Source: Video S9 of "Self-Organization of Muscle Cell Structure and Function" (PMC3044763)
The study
The authors grow neonatal rat ventricular myocytes on adhesive fibronectin islands of defined shape (triangle, square, circle, stair) and compare the cells' internal architecture and contractility with a computational model.

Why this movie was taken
It is part of the traction force measurements on spontaneously beating cells. A myocyte shaped by a triangular island sits on a soft polyacrylamide gel (about 3 kPa) containing 0.2 µm fluorescent beads, perfused with Tyrode's solution at 37°C. Bead images beneath the cell were taken at 28.1 Hz with a 63× objective. The movie shows a computed map, not raw fluorescence: white arrows are frame-to-frame displacements of the gel on a discretized grid (beads were not traced individually), and colour gives displacement magnitude (blue 0 to dark red, just above 1 µm). The magenta line is not explained in the caption; it is presumably the cell outline. One panel, covering a full contraction cycle; printed clock 0 to 517 ms. Scale bar 10 µm.

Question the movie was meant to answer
Where, when and in which direction does the substrate move during a beat of a triangular myocyte?

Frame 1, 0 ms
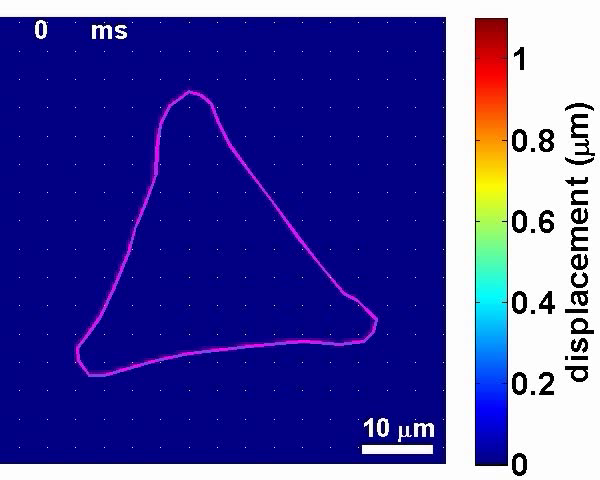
A single neonatal rat ventricular myocyte, spread on a triangular fibronectin island with sides of roughly 42 µm, grips a soft gel that serves as its force gauge. In cardiac myocytes generally, each spontaneous action potential lets in calcium, which triggers further release from the sarcoplasmic reticulum. Calcium binding to troponin then frees actin for myosin, and the sarcomeres shorten. Myofibrils pass that pull through integrin adhesions to the fibronectin, so the gel should move inward beneath the anchorage sites and recoil as calcium is pumped away. In other work on confined muscle cells, calculated forces and adhesion proteins such as vinculin concentrate at the corners (PMC3471892), so the experiment asks whether gel motion focuses there and how it rises and falls within one beat.

The cell's state at 0 ms is not really measured. The caption describes displacement from one frame to the next, and the first frame has none before it; the exact zero at every grid point, without even tracking noise, is probably a starting reference. The cell may well be in diastole, but the map cannot show that, and any steady resting tension would be invisible in it. The gently inward-bowed lower and left edges between the rounded corners hint that the cell already carries some. Calcium, sarcomeres and adhesions are not imaged and must be inferred from how the gel moves.

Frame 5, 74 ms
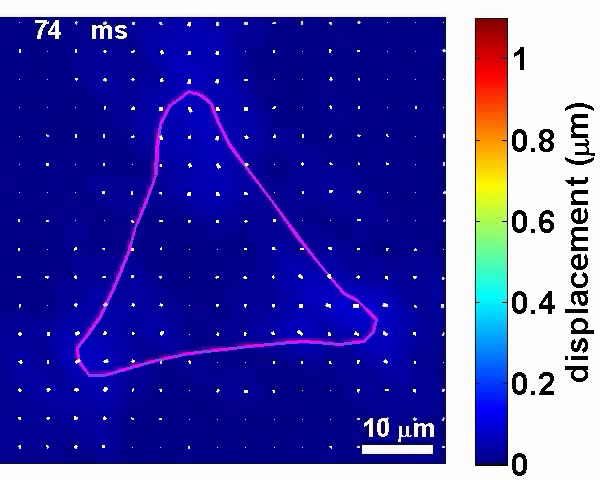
The myocyte is just starting to contract, with a faint pull at all three corners together. Gel beneath and beyond each corner moves by at most about 0.07 to 0.09 µm, under a tenth of the scale's maximum, while the cell's middle and the gel far from the cell move about 0.01 µm or less. The arrows are tiny, but those around the corners almost all point into the cell. That pattern fits the first cross-bridges pulling on myofibrils anchored at the corners, probably as calcium begins to rise.

Tracking noise or drift is a poor explanation, because neither would converge on three separate corners; the motion that reaches past the cell edge lies next to the corners, as expected when an elastic gel is dragged along. The step is small, however, and no map is shown for 37 ms, so the exact moment of onset cannot be placed within the interval since 0 ms. That the three corners begin within the same step suggests near-simultaneous activation across the cell.

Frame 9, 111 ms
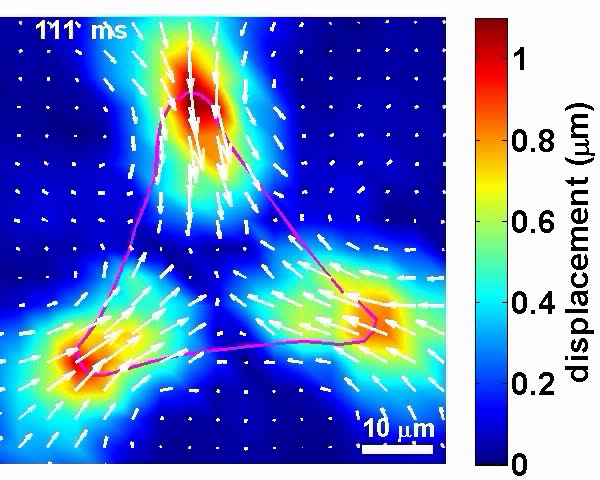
The myocyte contracts in earnest, pulling its three corners inward together within one sampling interval of about 37 ms. The gel moves about 1.1 µm at the upper corner, just over 1 µm at the lower left and about 0.9 µm at the right, more than ten times the faint step at 74 ms, or up to about 30 µm per second. All three sets of arrows converge on the interior. An action potential and calcium release spreading through the whole cell probably activate its sarcomeres nearly together, though any lag between corners shorter than a frame would be missed.

The long edges and the centre move only about 0.1 µm, which fits myofibrils anchored mainly at the corners. The quiet centre need not mean idle sarcomeres, since opposing pulls can cancel there. Gel beyond each corner is dragged along elastically.

Because the map shows motion from one frame to the next, a large step means fast shortening rather than the deepest shortening. The cell can go on shortening while these steps get smaller, and relaxation should reverse the arrows.

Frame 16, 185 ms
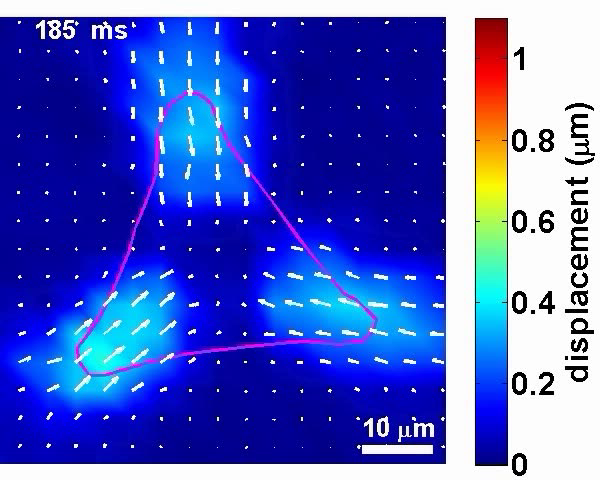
The myocyte is still shortening at all three corners, but more and more slowly. Inward steps fall from about 1 µm at 111 ms to roughly 0.7 µm at 148 ms and 0.35 to 0.45 µm now, and the arrows still converge on the interior. With motion mapped from frame to frame, smaller inward steps add to the contraction rather than undo it: the steps so far sum to roughly 2.0 to 2.3 µm at each corner.

The slowing probably comes from load as well as chemistry. The more the gel is stretched, the harder it pulls back, so sarcomeres approach the point where active tension and the gel balance. Falling calcium could also be reducing the number of attached cross-bridges; the map cannot separate the two.

The corner pattern persists and the centre and long edges stay comparatively quiet, so the same anchorages carry the whole contraction. The lower-left corner now moves slightly more than the upper one, which was fastest at 111 ms. Perhaps the upper corner neared its balance a little sooner, but the difference is small.

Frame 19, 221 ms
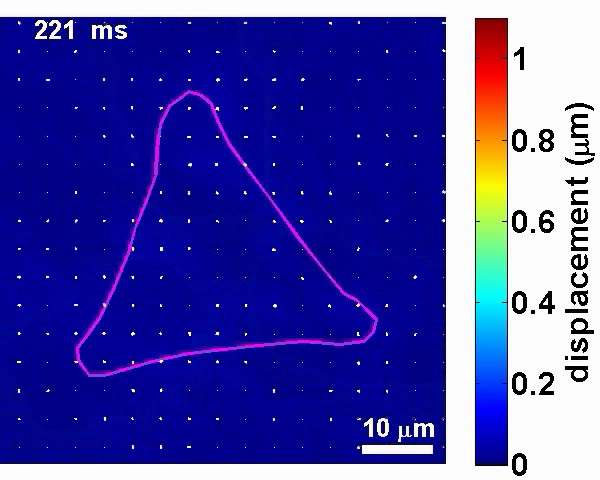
The myocyte pauses at or near its greatest shortening. Inward steps of 0.35 to 0.45 µm at 185 ms fall to 0.05 µm or less at all three corners together, and the corner pattern disappears, with motion beneath the corners no larger than at the cell's centre. The remaining arrows are tiny; those near the upper corner still lean inward, perhaps the last trace of shortening, and the others look like tracking noise.

In a frame-to-frame map, stillness after a run of inward steps means the corners are held where the pull left them, not that the gel has sprung back. Active tension is probably balancing the elastic pull of the gel, while fewer new cross-bridges form as calcium falls. No outward motion has been seen that could have returned the roughly 2 µm of inward displacement.

The pause fits within about one sampling interval, so the cell does not hold a long plateau of contraction before the next change, or at least none is resolved by this map. Tension itself is not measured here.

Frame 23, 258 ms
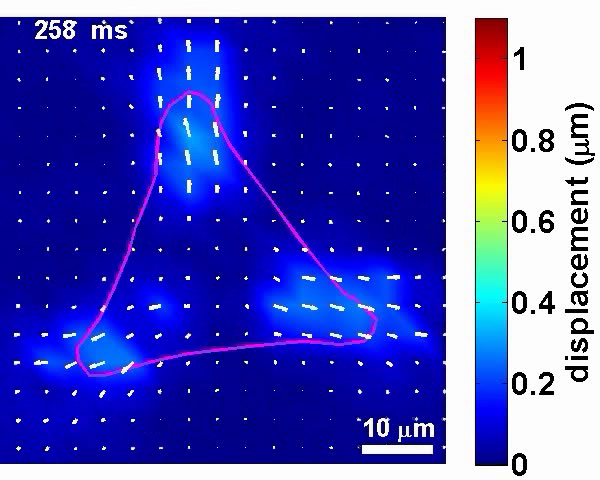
The myocyte has begun to relax, letting the stretched gel draw all three corners back outward. Corner motion returns together within one sampling interval, at about 0.25 to 0.3 µm. The arrows now point away from the cell's interior, opposite to the earlier pull. The long edges and most of the centre stay quiet, so release occurs along the same corner anchorages that carried the contraction. At the lower left, the arrows lie closer to the lower edge than they did during the pull, so the first release there is not an exact reversal.

Elastic overshoot past rest is unlikely, because the corners stood still before reversing and the inward displacement had not yet been returned.

Recoil starts at only about a quarter of the peak shortening speed. Probably, falling calcium lets cross-bridges detach gradually, so residual active tension still opposes the gel; in rat cardiac muscle generally, calcium and thin-filament activation decline together after peak shortening (PMC10911597). Outward motion should continue until it roughly cancels the summed inward steps.

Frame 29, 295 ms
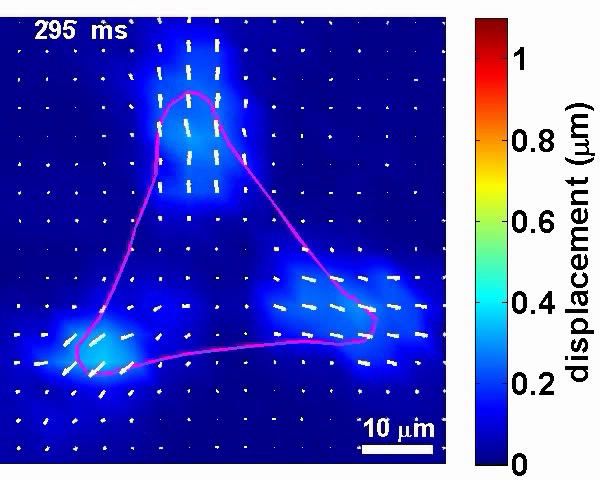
The myocyte keeps relaxing, and the gel draws its corners outward for a second consecutive interval at a fairly steady pace. Outward steps remain about 0.3 µm at the upper and right corners, while the lower left quickens from about 0.26 to 0.34 µm, its arrows turning more diagonally, along the corner's axis. That difference probably reflects slightly uneven release of tension, though it spans just one step.

Sustained outward motion makes elastic overshoot still less likely. A thin elastic gel freed at once should recoil fastest immediately and then slow. This steady release instead suggests that the cell sets the pace, probably as falling calcium lets thin filaments switch off and cross-bridges detach gradually.

Inward steps at the three corners summed to roughly 2.0 to 2.3 µm; about 0.6 µm has been returned, so relaxation is perhaps a quarter complete and should continue.

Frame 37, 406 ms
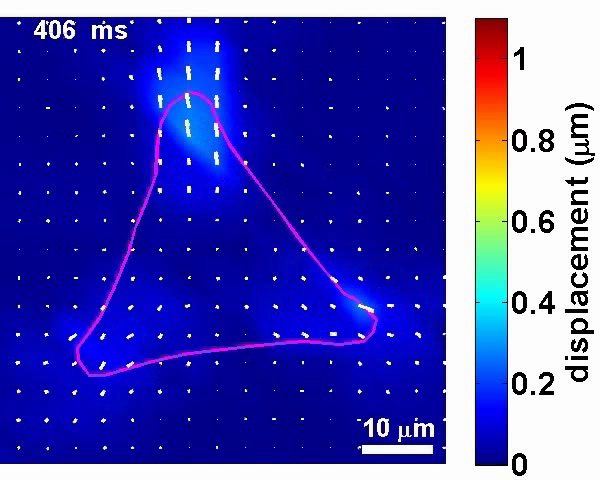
The myocyte keeps relaxing through three more sampling intervals, but its corners stop doing so in step. At 332 and 369 ms the gel still carries all three corners outward by about 0.3 µm per step, extending the steady release. By 406 ms the lower-left corner has slowed to roughly 0.1 µm, and at the right corner only the tip moves near 0.2 µm. The upper corner holds close to 0.3 µm, its arrows still lying along the corner's axis.

The long, even phase fits gradual cross-bridge detachment setting the pace. The upper corner's longer recoil may reflect slower release by its myofibrils, which the map cannot show directly. It is not simply the corner with most to return, since the lower left was pulled in about as far.

Outward steps now sum to roughly 1.4 µm at each corner, against 2.0 to 2.3 µm inward, so recovery is perhaps 60 to 65%. The lower-left corner has therefore slowed before its gel strain appears spent. Either some tension is still held there, or the map undercounts small outward steps. A small, slow tail should follow.

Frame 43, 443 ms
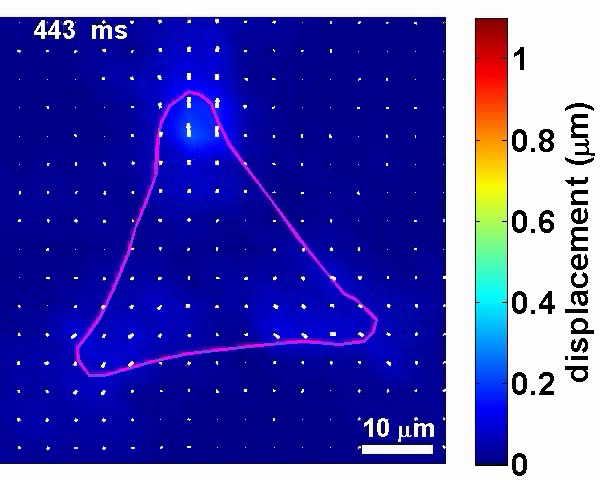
The myocyte is entering the slow tail of relaxation, with the upper corner finishing last. Gel there still recoils outward, but the step has fallen from nearly 0.3 to roughly 0.2 µm and is now confined to the apex. At the right corner, the fast-moving tip has dropped from about 0.2 µm to 0.1 µm or less, matching the lower-left corner, which slowed only slightly further.

This slowing fits the tail expected from 406 ms. Probably fewer force-bearing cross-bridges detach in each interval, and less stored strain remains to drive recoil. The right tip's sudden drop rests on essentially one grid point, so it could be a last local release or a tracking error.

Outward steps now total about 1.65 µm at the upper corner and 1.5 µm at the other two, against 2.0 to 2.3 µm inward. With steps this small, the shortfall of half a micrometre or more will not close quickly. It may be undercounted recoil or tension released later; the map alone does not establish residual tension.

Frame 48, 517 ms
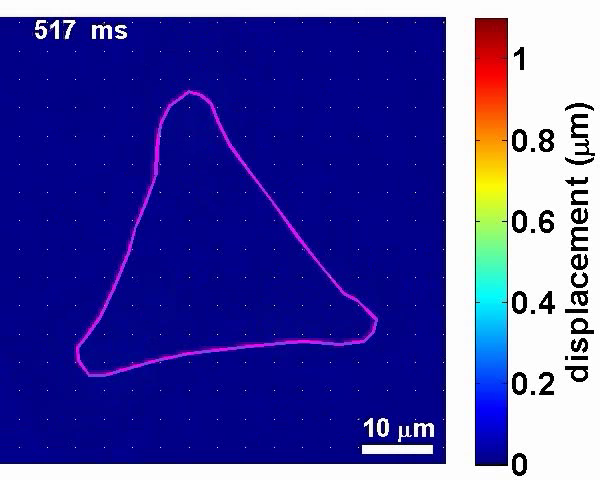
The myocyte has all but stopped moving the gel. By 480 ms the upper corner, the last to recoil, moves it only about 0.08 µm per step, and the other two corners about 0.07 to 0.08 µm, with arrows still pointing outward. This is as faint as the step at 74 ms but opposite in direction, as expected at the end of the tail, when probably few cross-bridges are still letting go.

The complete zero at 517 ms should not be read as perfect diastolic stillness: even the pause at 221 ms showed small arrows, and here there are none. Like the map at 0 ms, this final one is probably filled in or a reference, so true rest after the beat was not measured.

Over the beat, the corners shorten for roughly 110 ms after a faint onset and lengthen for about 260 ms. Outward steps total roughly 1.5 to 1.7 µm against 2.0 to 2.3 µm inward, so the maps account for only two-thirds to three-quarters of the return. Undercounted small steps, later recoil or lasting tension could each explain the rest.

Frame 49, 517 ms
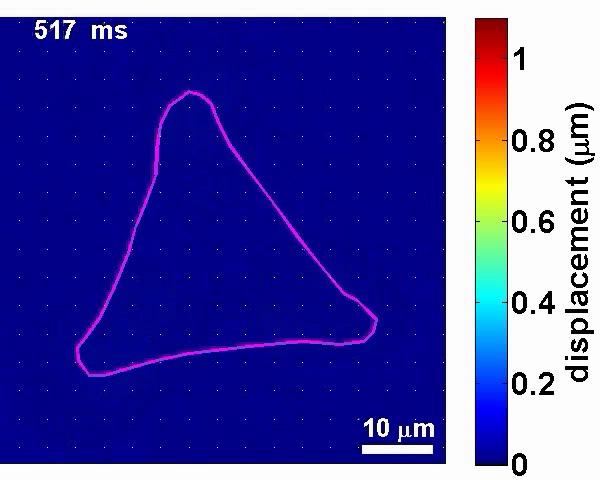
The myocyte shows no new behaviour here: the clock still reads 517 ms and the map is the same uniform zero, so this is a held final frame rather than further time at rest. It adds no evidence about diastole, about whether the gel returned fully, or about when the next spontaneous beat would begin.

The evidence on the beat therefore ends with the small residual outward steps at 480 ms. Up to then, the cell moved the gel mainly at its three corners, inward in a fast burst and then outward more slowly after a brief pause. That asymmetry probably reflects quick, cell-wide activation of the sarcomeres followed by gradual calcium removal and cross-bridge detachment, though neither calcium nor sarcomeres were imaged.

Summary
A neonatal rat ventricular myocyte on a triangular island pulls on a soft gel, probably through myofibrils ending at corner adhesions. In cardiac myocytes generally, calcium release activates the sarcomeres, and calcium removal lets cross-bridges detach so that stretched elastic elements restore length. Here only gel motion was measured.

At 74 ms all three corners were just beginning to pull inward, by less than 0.1 µm. By 111 ms they pulled by about 0.9 to 1.1 µm in one interval of about 37 ms. These steps shrank to about 0.7 µm at 148 ms and 0.35 to 0.45 µm at 185 ms, and the cell paused at 221 ms, near peak shortening. From 258 ms the arrows reversed and the corners moved outward at roughly 0.25 to 0.35 µm per step. The lower-left and right corners slowed by 406 ms and the upper corner by 443 ms; little motion remained at 480 ms. The uniform zeros at 0 and 517 ms are probably reference or filled-in maps, as the square and circular cells' movies also begin and end this way. The reversal supports reading the maps as frame-to-frame motion.

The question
The substrate moves mainly beneath and just beyond the three corners, while the long edges and centre move little. It moves inward, roughly along each corner's axis, from a faint start by 74 ms until 185 ms, fastest at 111 ms. After the 221 ms pause it moves outward from 258 to about 480 ms. The 111, 185, 258 and 443 ms frames show this best. A brightfield movie of a triangular myocyte (Video S7, not stated to be the same cell) has a similar course: its corners move in over three intervals, then out over about six.

The movie answers where, when and in which direction clearly at this sampling, but only partly for onset order, full return and traction. Lags under 37 ms are hidden, no 37 ms map is shown, and displacement is not force. Inward steps sum to 2.0 to 2.3 µm against 1.5 to 1.7 µm outward. The square and circular cells' maps nearly balance, so this shortfall is not shared by every movie made this way. The brightfield triangle's corners travel about 6 µm and return to within about 0.4 µm, so lasting shortening is not typical of every beat; whether this cell kept tension or its recoil was undercounted is open.

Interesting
1. Lengthening takes over twice as long as fast shortening and runs at a nearly steady pace. The cell, not the gel, probably limits recoil through gradual cross-bridge detachment. In the companion square cell, whose gel is presumably similar, recoil reached about 1 µm per step, so such a gel can move faster. The asymmetry is clear, its cause moderately likely. Imaging calcium with faster bead tracking, while slowing SERCA or varying gel stiffness, would test it.

2. The corners start together but finish separately, the upper one last. Local differences in myofibrils or calcium removal could explain this; initial pull is a weaker explanation, because the lower-left corner was drawn in as far as the upper one. Confidence is low to moderate from one beat. Repeated beats, followed by α-actinin and vinculin staining of the same cell, would show whether the order is stable and structural.

3. The lower-left corner pulls diagonally at 185 ms, but its first recoil at 258 ms runs more along the lower edge, about 15° off the earlier line, before turning diagonal again. Myofibrils of different orientation may release tension in sequence. Confidence is low, since the steps are small and the grid coarse. Denser tracking over many beats, with live sarcomere labelling, would test it.

